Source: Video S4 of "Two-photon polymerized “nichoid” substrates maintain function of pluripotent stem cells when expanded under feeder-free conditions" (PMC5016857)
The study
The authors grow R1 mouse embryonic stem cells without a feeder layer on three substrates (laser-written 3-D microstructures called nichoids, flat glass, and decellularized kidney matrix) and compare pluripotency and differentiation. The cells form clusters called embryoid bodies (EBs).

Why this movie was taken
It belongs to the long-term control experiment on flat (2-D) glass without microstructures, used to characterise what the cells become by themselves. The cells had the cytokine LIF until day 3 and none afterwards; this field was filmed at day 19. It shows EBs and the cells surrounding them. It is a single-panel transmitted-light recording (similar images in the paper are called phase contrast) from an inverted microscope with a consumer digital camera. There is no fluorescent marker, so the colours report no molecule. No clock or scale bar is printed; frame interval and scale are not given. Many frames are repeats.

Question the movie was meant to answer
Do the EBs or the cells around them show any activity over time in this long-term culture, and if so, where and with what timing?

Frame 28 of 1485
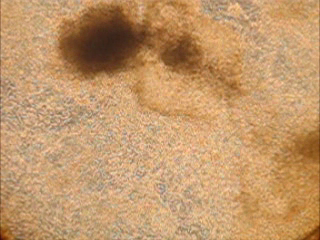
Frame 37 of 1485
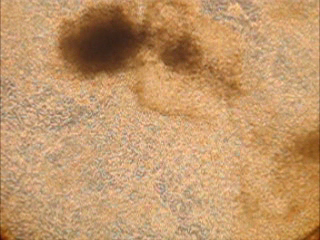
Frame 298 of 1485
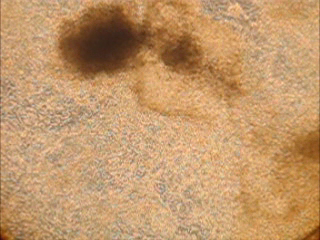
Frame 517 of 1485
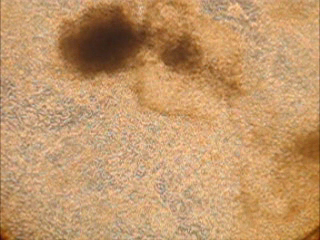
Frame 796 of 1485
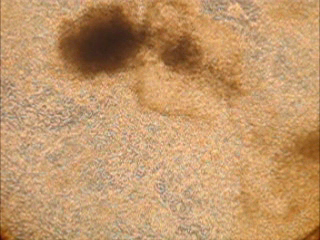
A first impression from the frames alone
Two beating areas in one continuous cell sheet keep separate rhythms. Seen: the border patch beats 39 times, about every 38 frames, and its regular pulses cross the kymograph from start to end. The notes record about 33 twitches in the ridged patch, about every 44 frames. The order of the two sites changes from beat to beat, and at frame 1264 one twitches while the other rests. Known: well-coupled cardiomyocytes normally lock to the fastest pacemaker. Inference: two pacemakers are separated by cells that are poorly coupled or not excitable, although the sheet looks continuous between them.

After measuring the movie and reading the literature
Two neighbouring beating patches keep separate rhythms
In a dish of mouse stem cells in which some cells had begun to beat, two patches whose movements almost touch each kept its own rhythm with no detectable timing link, and one of four other movies from the study shows a similar pair.

What cannot be tested here comes first. Showing that two beating areas are electrically uncoupled needs calcium or voltage imaging, pacing, or stains for connexin and troponin. The movie shows only motion.

The first reader's observation holds. After 19 days on glass, two zones in the sheet around the embryoid bodies move rhythmically: a large one along a curved border and a small ridged patch at the left image edge. The large zone beats 39 times at a mean of 37.8 file frames, the left patch 33 times at 44.4, with pauses of about 80 frames. The 32 left beats that could be placed in the main cycle fall at all phases (R=0.12, p=0.76); the reverse test agrees (p=0.86). Neither interval depends on the other's beat, and no delay is preferred (7 of 33 beats in the best window, chance limit 11). The same phase test finds strong locking within each zone (R=0.97 and 0.98).

Some measurements go the other way. The left patch speeds up, from a mean interval of 51.7 frames early to 38.4 late, close to the main zone's 37.7, and the last 10 main intervals each contain one left beat. Shuffled beat trains do this often (p=0.31), and late phases still wander (p=0.38). A finer map shows no still strip between the zones: their motion fields meet or slightly overlap. That may be passive pulling, but it means the width of any barrier is unknown. Triggering of 20% of left beats would usually be missed (power 34%), whereas 40% would be found (95%).

A similar pair appears in 1 of 4 other movies: in Video S6 a corner patch beats 22 times against 34, without detected locking, while another patch follows the main zone beat for beat. The other three show one rhythm each.

The best reading is two groups of beating cells with separate pacemakers and no effective transmission while filmed. Cell identity, two pacemakers and the nature of the boundary are inferred. Weak coupling is the main rival. The premise that coupled cells follow the fastest site is not universal.

The paper reports beating and one rate, 42 per minute, and compares no sites; its other marker figures stop at day 14. Independent rhythms of separate cardiomyocytes and faulty synchrony through fibroblasts are published, as is video mapping of uncorrelated regions. This is a real but ordinary case. A single rate does not describe this field.

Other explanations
(1) Weak coupling, including occasional capture or entrainment beginning late in the movie: about 15%. For: rate convergence, final 1:1 run, touching motion fields. Against: none of these exceeds shuffled trains, and late phases still range 0.28-0.83.
(2) One source with variable conduction to the left patch: about 4%. Against: phase at chance, no preferred delay, several intervals with no beat or two beats of the other zone.
(3) Artefact of drift, compression or the image step: under 1%.
(4) Passive dragging as the cause of the left beats: excluded for the patch core (main-triggered motion below null); passive dragging probably does move tissue at the boundary, so the width of any inactive strip is unknown.
Compatible with the best reading: the left patch may be the edge of a larger group outside the field, with its pacemaker off-screen.

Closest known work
Nearest opened: PMC3123623. Embryonic mouse cardiomyocytes not in contact beat independently and uncorrelated; joined through a fibroblast they synchronise and can lose synchrony for up to 30 beats. Same: independent neighbouring rhythms and imperfect synchrony through another cell. Differs: engineered single-cell chains, not patches in an ES-derived sheet.
PMC8886216 (opened): video mapping of regions with uncorrelated rhythm in one field of cultured cardiomyocytes. Same kind of observation; different cells.
PMC8178324 (opened): attached clusters synchronise to the slower interval, so locking to the fastest site is not universal.
PMC4736407 (opened): fibroblasts make ES-cardiomyocyte beating irregular; no propagation block found; one site per culture.
PMC4452796 (opened): shifting activation sites in rat monolayers.
PMC3043062 (opened): synchronous calcium in one human iPS colony.
Left as new: only the measured example in this R1 ES culture. Independent beating areas in such cultures are, to general knowledge, common; my searches found no paper measuring this exact case.

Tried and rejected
Fixed delay, fixed beat ratio, phase clustering, phase-dependent intervals, windowed locking and a late 1:1 run: none exceeds shuffled trains. A still gap between the zones, claimed from the coarser a check, was rejected by the finer a check. Third rhythm in the main field: none found. Drifting debris in S3 and S5 was not counted. Absolute rate is not claimed because file timing is not given.

